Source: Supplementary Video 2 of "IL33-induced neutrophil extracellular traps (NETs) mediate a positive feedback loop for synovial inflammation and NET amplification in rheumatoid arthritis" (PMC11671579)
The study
The authors isolate neutrophils from the blood of rheumatoid arthritis patients and healthy donors, and test whether IL-33 affects the release of NETs, which are extracellular webs of DNA and granule proteins. They also use cultured synovial fibroblasts and a mouse arthritis model.

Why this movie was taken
It is the PBS condition of a live-imaging set of three; the other two movies show neutrophils given IL-33 or the chemical stimulus PMA. The text cites the set for neutrophils from rheumatoid arthritis patients. Single field: cells appear in grey, apparently transmitted light, with Sytox Green DNA dye in green. The authors use the dye to label dying cells and NETs; by itself it does not tell one from the other. Imaged every 2 min on a Leica DMi8; the printed clock (h:min:s) runs from 0 to about 1 h 58 min in the usable frames. Scale bar 100 µm.

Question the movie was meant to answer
Without an added stimulus, do the neutrophils change in appearance or become green over time, and if so, how many and when?

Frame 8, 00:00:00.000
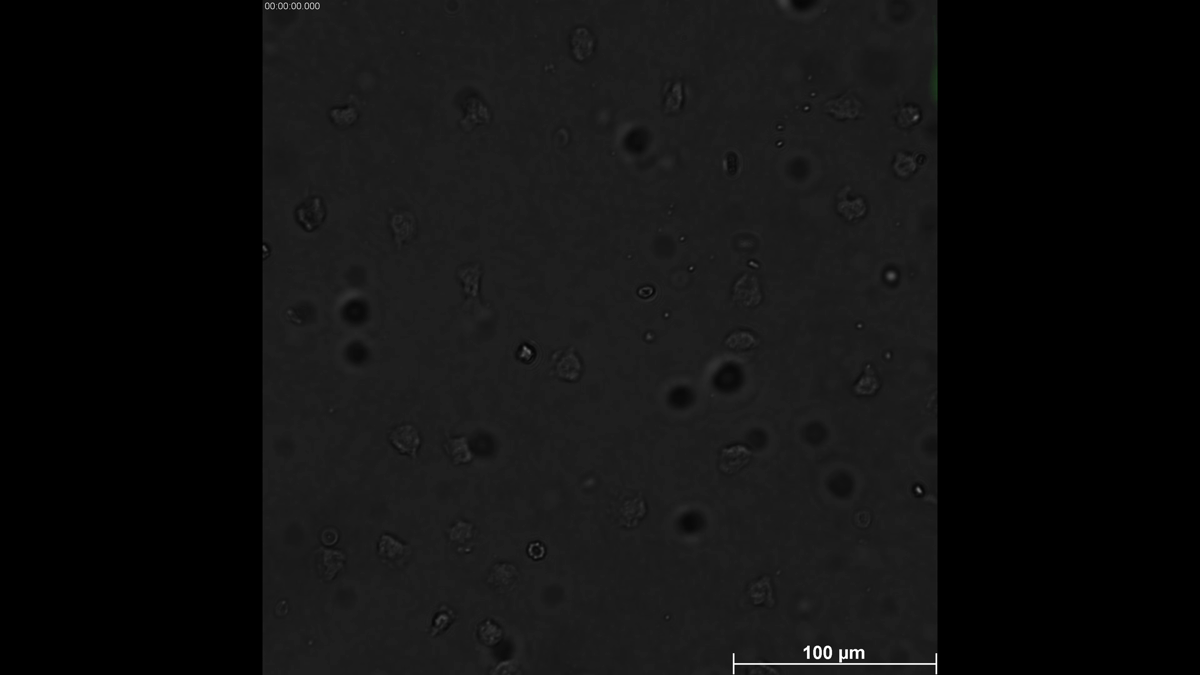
These are neutrophils isolated from blood, most likely from a rheumatoid arthritis patient, resting on the dish in PBS with no added stimulus. A healthy neutrophil carries a lobed nucleus and a cytoplasm packed with granules, and on a surface it spreads and crawls by pushing out an actin-rich front and retracting its rear. Its intact membrane excludes Sytox Green, so the dye reports DNA only when the membrane fails or chromatin is released. In NETosis, known from other work, chromatin decondenses, mixes with granule proteins and spills out; necrosis or late apoptosis would also let the dye in. This control therefore asks how much shape change and dye entry arises from isolation, adhesion and time alone.

At the start, nearly all the cells appear alive and already adherent. Roughly two dozen are flattened, about 10–15 µm across, with granular interiors and irregular outlines; several taper or bear small projections, suggesting polarisation, though one frame cannot show crawling. None of the cells in focus has detectable Sytox signal. The only signal is a faint patch cut off by the right edge, probably from a dead cell or released DNA already present before recording. The smaller, ring-like or scalloped bodies are probably residual red cells, and the tiny specks platelets or debris.

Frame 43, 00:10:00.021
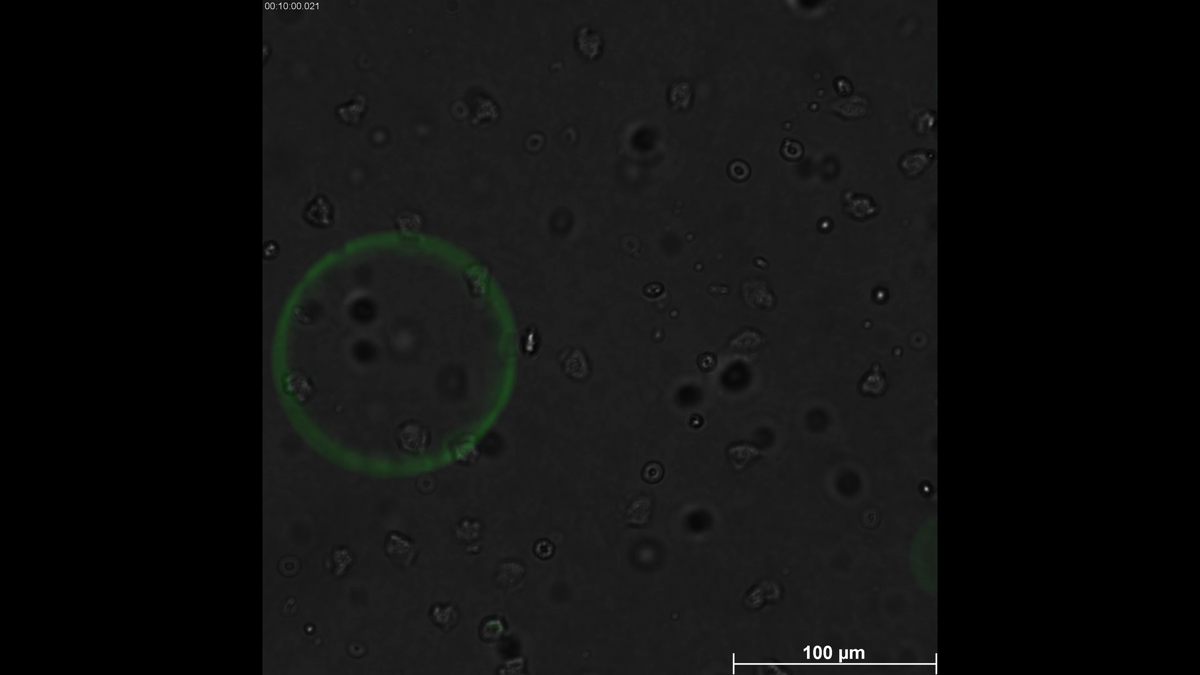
The adherent neutrophils remain active, extending and withdrawing small projections and tails with little net displacement, and nearly all still exclude Sytox. More cells are also settling from suspension. Near the left edge, one arrives by 4 min as a compact, refractile sphere, stays round through 8 min, then is flattened and granular by 10 min. This is probably a neutrophil attaching and spreading through integrin adhesion and actin remodelling, so contact with the dish may itself be a mild stimulus. Several ring-shaped probable red cells settle too.

The large Sytox ring is not a NET. It spans about 115 µm, appears only in this frame and leaves the cells beneath unchanged, so it is probably the defocused image of a dead cell or DNA fragment drifting above them. A bright disc near the lower edge at 4 min, gone by 6 min, fits the same explanation.

One neutrophil near the bottom now has faint signal, possibly early membrane leakage; later frames must confirm it.

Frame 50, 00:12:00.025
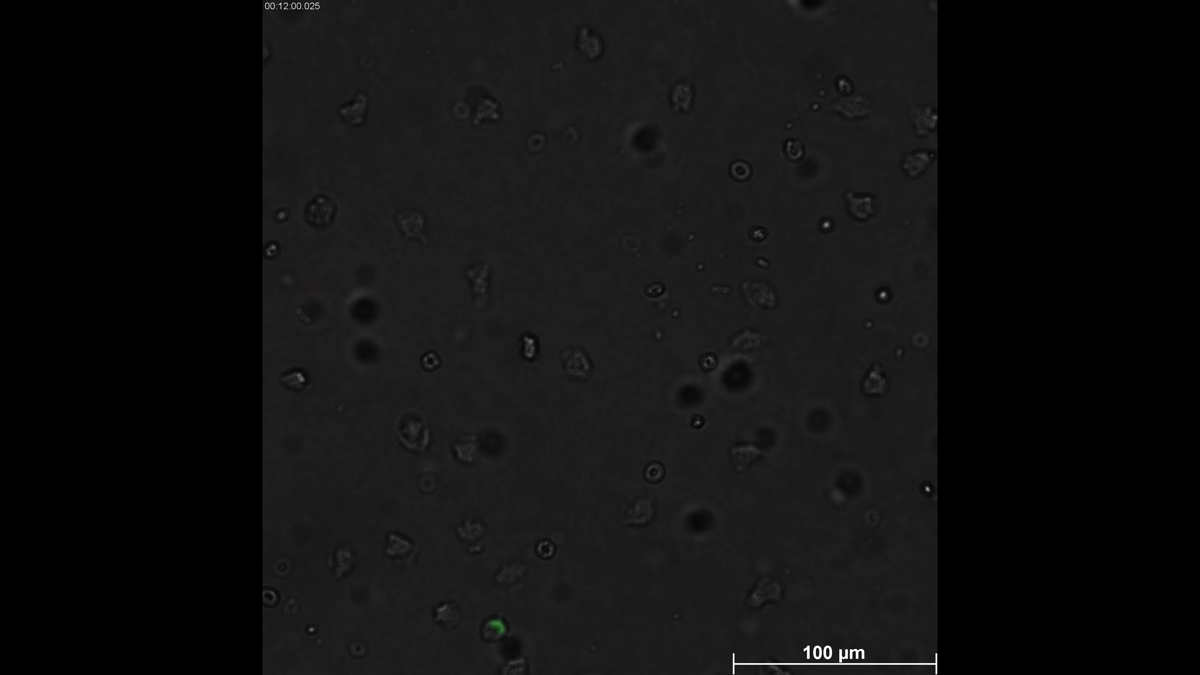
One neutrophil near the bottom has now lost its barrier to Sytox: the faint signal at 10 min is clearly brighter at 12 min, confirming the suspected leak. Its DNA stains as a compact, curved patch on one side of a still-rounded cell, probably part of the lobed nucleus, with no visible spread beyond the cell outline. The membrane has therefore failed, but chromatin has not visibly been expelled. So early and without stimulus, damage during isolation seems likelier than classical NETosis, which in other studies usually takes hours, though the dye alone cannot decide.

The other in-focus neutrophils still exclude dye and keep remodelling, presumably through actin and adhesion turnover: at upper left a triangular cell rounds up, while another near the left edge becomes compact and tapered. The large ring has vanished and the cells beneath it remain unstained, supporting a drifting, out-of-focus source. More probable red cells have settled into focus.

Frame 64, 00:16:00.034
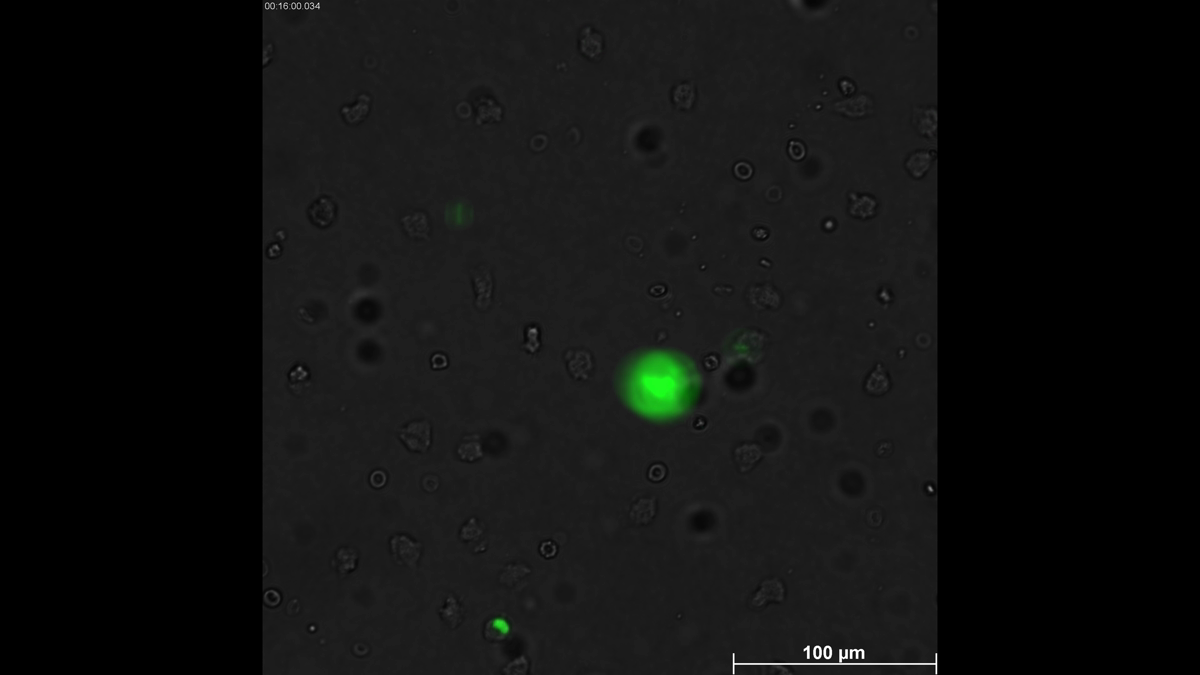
The leaking neutrophil near the bottom remains the only one with sustained Sytox entry. Its DNA signal brightens through 14 and 16 min, as expected when more dye reaches and binds chromatin through a failed membrane. The stained patch stays compact, perhaps with two lobes, inside a rounded outline. Chromatin that still looks condensed after several minutes argues against NET release so far and fits passive cell death better.

The roughly 40 µm bright body is probably a dead cell or released DNA clump adrift above the dish: it appears in one time point over an area with no in-focus neutrophil. A similar body crossed the upper right corner at 14 min. Faint signal over a neutrophil at the top at 14 min is gone by 16 min, so it was not lasting dye entry. The new faint signal over a neutrophil right of the bright body needs the same test.

The unstained cells keep reshaping: the upper-left neutrophil stretches into a bent, elongated form, and the compact cell left of centre narrows, probably through continuing actomyosin activity.

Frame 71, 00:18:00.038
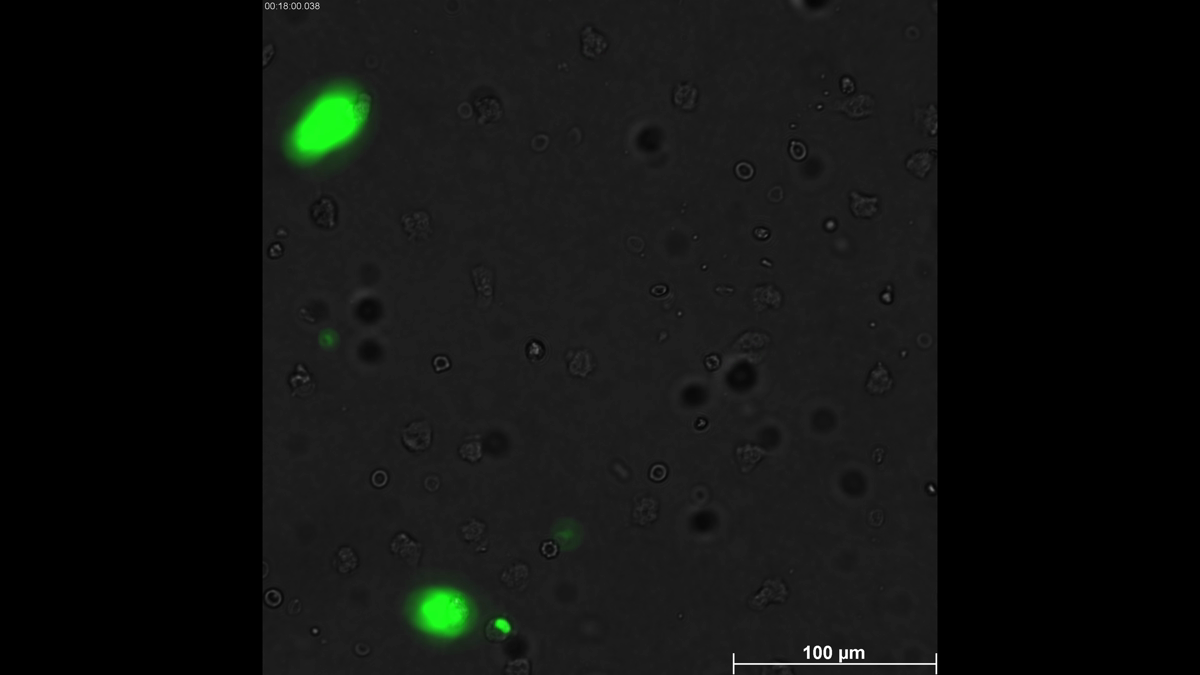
The attached neutrophils stay alive and keep remodelling, and the cell near the bottom is still the only one with sustained Sytox entry. Its stained DNA remains compact inside a rounded outline, so eight minutes after the first faint signal its chromatin has neither visibly decondensed nor escaped.

The faint signal over the neutrophil right of the earlier bright body is gone, so that cell had not lost its membrane barrier; the signal was probably passing DNA. The bright body has also left. Two others, roughly 50 and 35 µm across, now overlap the upper-left neutrophil and one near the leaking cell. Both neutrophils were unstained two minutes ago, and their granular texture still shows through the glow at one side. Drifting dead cells or DNA therefore seem likelier than sudden NET release, but persistence at these sites would challenge that.

Left of centre, the narrow two-part cell rounds up, while a neutrophil at upper right extends pointed projections, consistent with ongoing actomyosin contraction and actin-driven protrusion.

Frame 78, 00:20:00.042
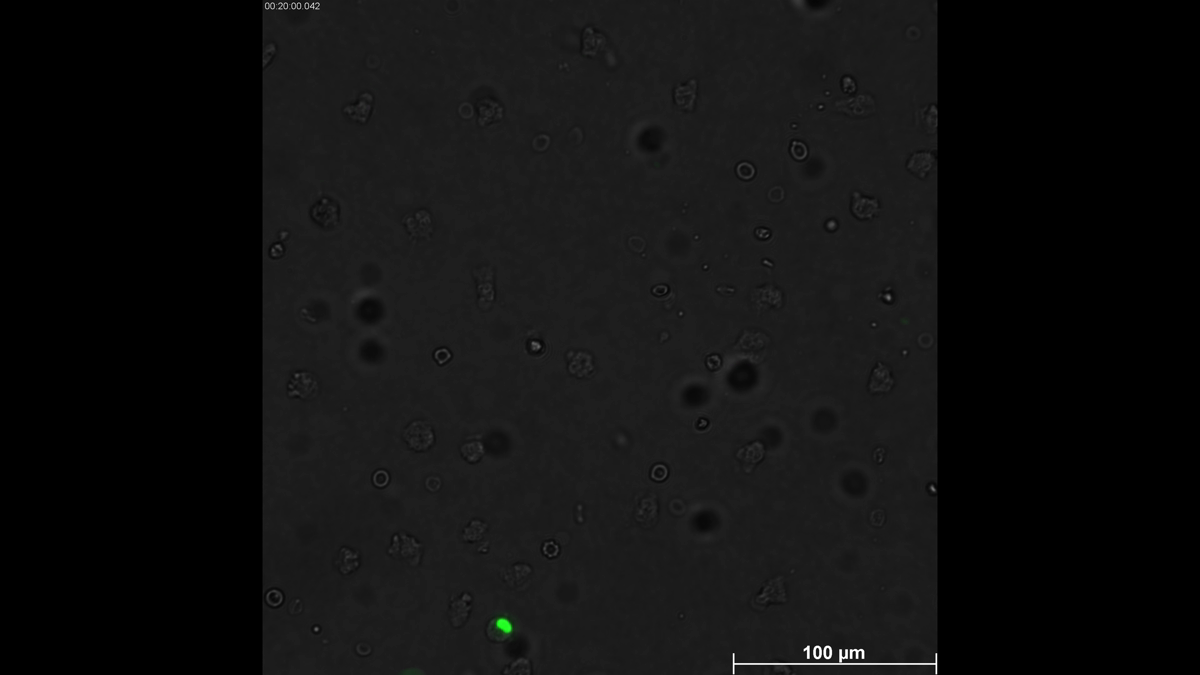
The two neutrophils that lay under the bright bodies are intact: both signals vanished within two minutes, leaving unstained, granular cells at the same sites. DNA released by these cells would probably have stayed attached to them or the dish, so this supports drifting dead cells or DNA and argues against NET release. The smaller, fainter signals, which overlay no neutrophil, have gone too.

Sustained Sytox entry is therefore still limited to the one neutrophil near the bottom. Ten minutes after its first faint signal, its stained DNA remains a compact, possibly two-lobed patch at one side of a round outline, with no visible swelling or spill, which still fits passive membrane failure better.

The living cells keep remodelling. Near the left edge, a compact, peaked neutrophil has flattened into a broad, granular disc, probably as actin-driven protrusion and integrin adhesion spread it on the dish. The upper-left neutrophil is now bent and lobed, and one at lower right has drawn its pointed outline into a rounder body, consistent with actomyosin contraction.

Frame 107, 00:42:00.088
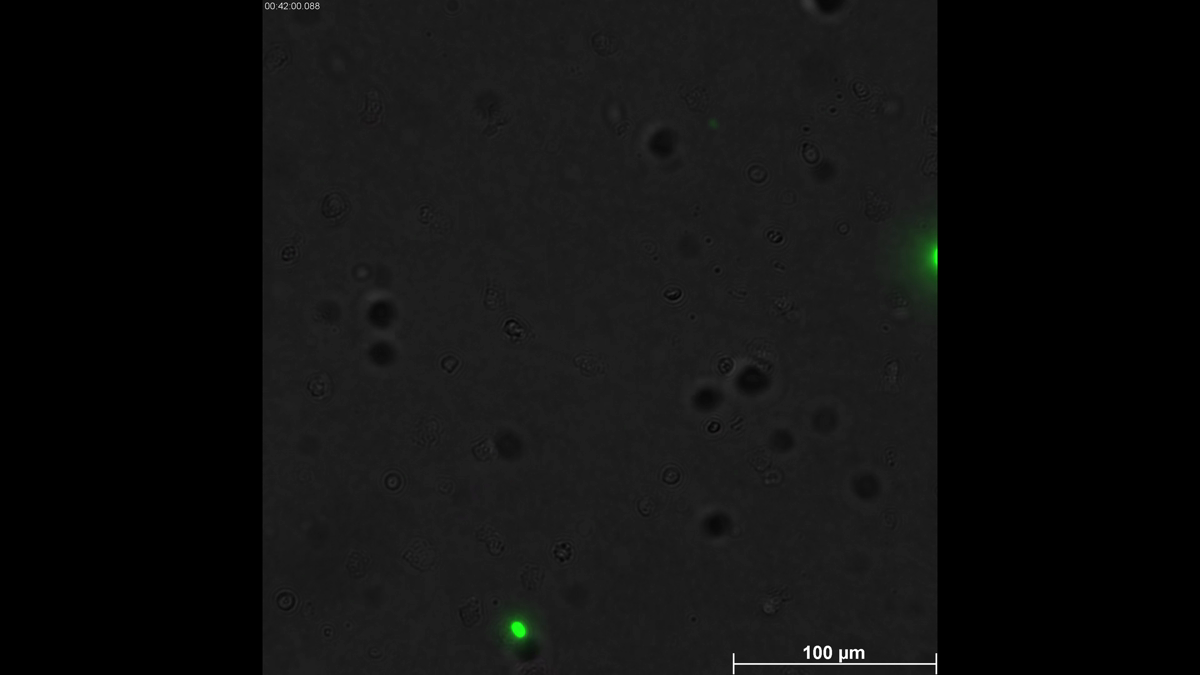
Most neutrophils still exclude Sytox after 42 min, and the cell near the bottom remains the only one confirmed to have lost its membrane barrier. Its DNA is still a compact body, about 8 µm across, now a single oval rather than possibly two-lobed. The lobes may have merged as the dying nucleus rounded up, but a focus shift that also fades the living cells could blur them together and add the halo. No chromatin web is evident after about half an hour, which still favours passive death over NET release.

The living cells stay motile: the disc-like neutrophil near the left edge had retracted by 22 min, so its spreading was reversible. The compact cell left of centre polarised, trailing a thin tail at 26 and 28 min while its body moved about 9 µm in 4 min, as expected of crawling with a protruding front and a retracting rear. By 42 min what is probably the same cell lies about 24 µm away and has turned back, so its path is not steadily directed.

The bright source at the right edge was absent at 28 min and lies where no in-focus neutrophil was visible; it could be drifting dead material or a newly arrived dead cell. Other Sytox-positive bodies at 24, 26 and 28 min did not persist.

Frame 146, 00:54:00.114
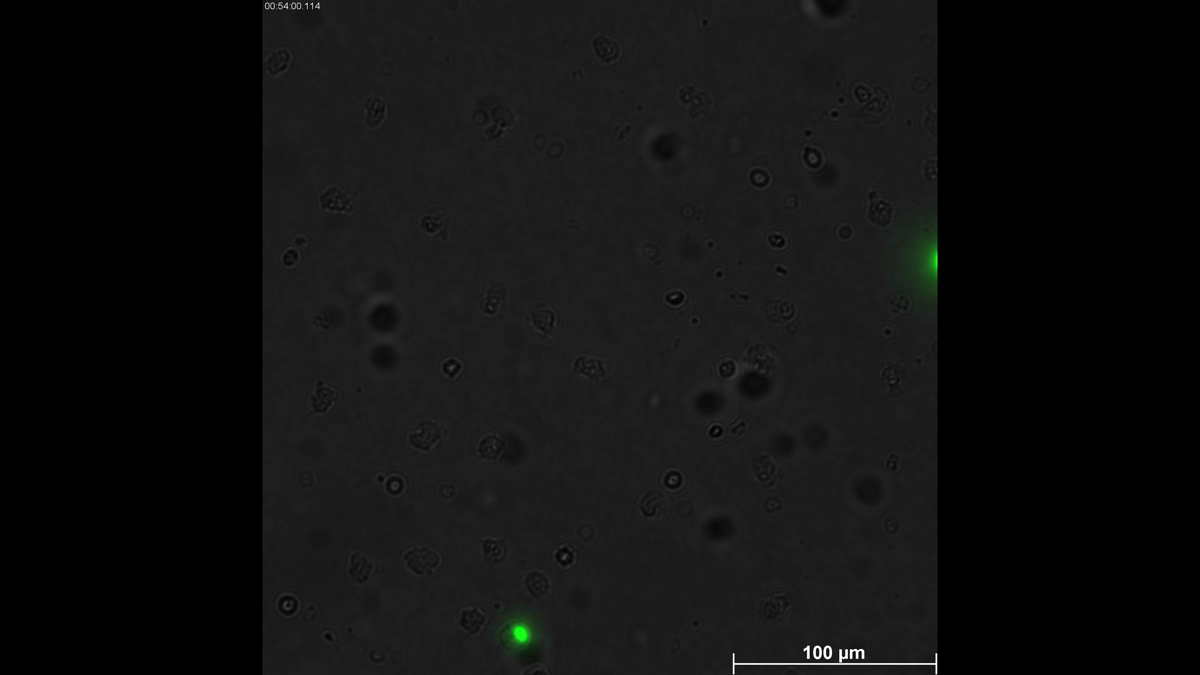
The neutrophils remain alive and motile at 54 min, and none in view has newly acquired lasting Sytox signal. The compact cell left of centre crawls about 15 µm, mostly between 44 and 50 min, then stays put as a flatter, granular cell, probably as front protrusion and rear contraction give way to spreading. Most others reshape their edges in place, as expected without a directional cue. Their sharper granules and borders reflect improved focus, not activation.

The dead cell near the bottom now shows a rounded outline with its stained DNA still compact at one side. More than 40 min after the first leak, no chromatin web is visible, which further supports passive membrane failure. Better focus has not restored clear lobes, so nuclear rounding remains possible.

The bright source at the right edge stays fixed for 12 min, so it is probably a settled dead cell or attached DNA, not drifting material as I had allowed. The faint ring at 44 min vanished by 46 min, leaving the neighbouring cells unstained.

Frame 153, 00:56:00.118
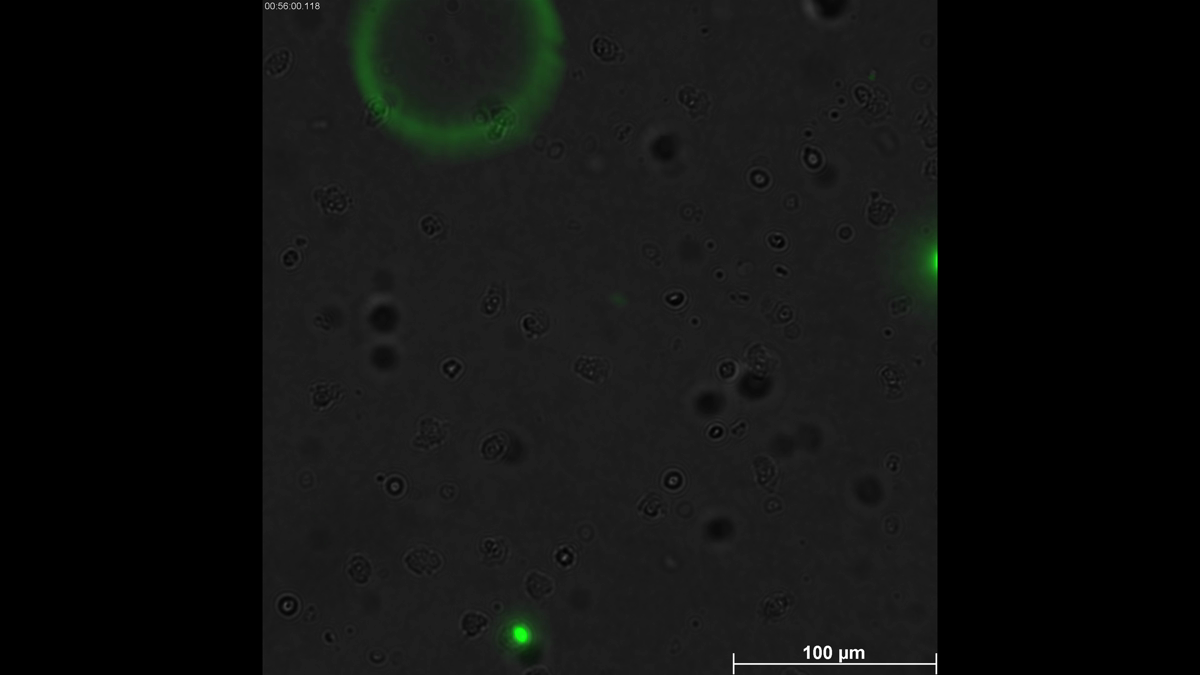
No neutrophil has clearly lost its membrane barrier in these two minutes, and the living cells keep reshaping. The new Sytox ring, about 100 µm across, resembles the one at 10 min and is probably again a defocused dead cell or DNA clump drifting above the dish. Two neutrophils under its rim look brighter, but the signal follows their granular texture and outlines, so they are probably bending light from the ring rather than taking up dye. If their signal outlasts the ring, that reading fails. Two faint specks, one over bare dish and one beside the upper-right neutrophil, are probably small DNA fragments.

The dead cell near the bottom still holds compact DNA without a web, and the right-edge source stays fixed.

Near the left edge, a tall neutrophil broadens sideways, while one left of centre shifts about 5 µm and rounds up, consistent with actin-driven protrusion and actomyosin retraction continuing without added stimulus.

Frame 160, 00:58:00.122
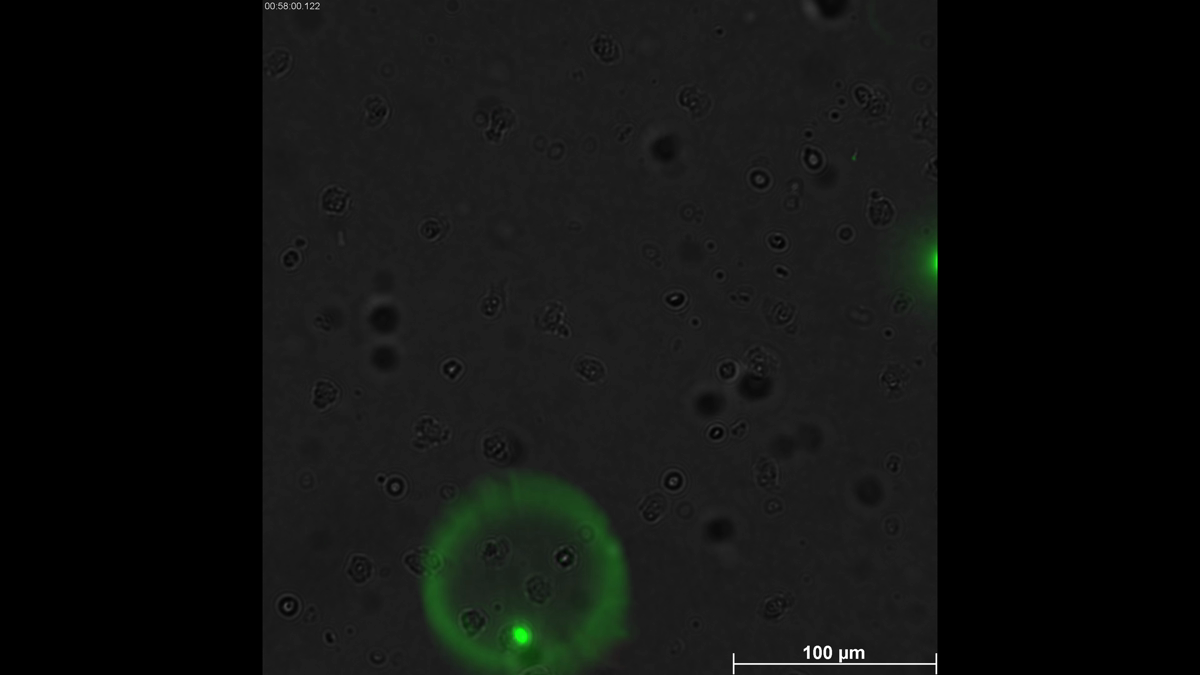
The two neutrophils that brightened under the ring at 56 min have kept their membranes intact: both are unstained and still granular now that the ring has left, which supports bent light over dye uptake. A ring of similar size now surrounds the dead cell near the bottom. It could be the same dead cell or DNA clump carried about 260 µm by fluid flow, or a second one at a similar height. It is not a NET from the dead cell, whose DNA remains compact. A neutrophil straddling the rim glows only on its overlapped side, again arguing against dye entry.

The living cells keep remodelling. Near the centre-left, one neutrophil shifts about 8 µm and changes from a rounded cell to an irregular one with a knobbed extension, probably through actin-driven protrusion and actomyosin contraction. Another nearby draws in to a rounder outline. The two faint specks have gone from their earlier sites, and one now lies elsewhere, as expected for loose DNA fragments.

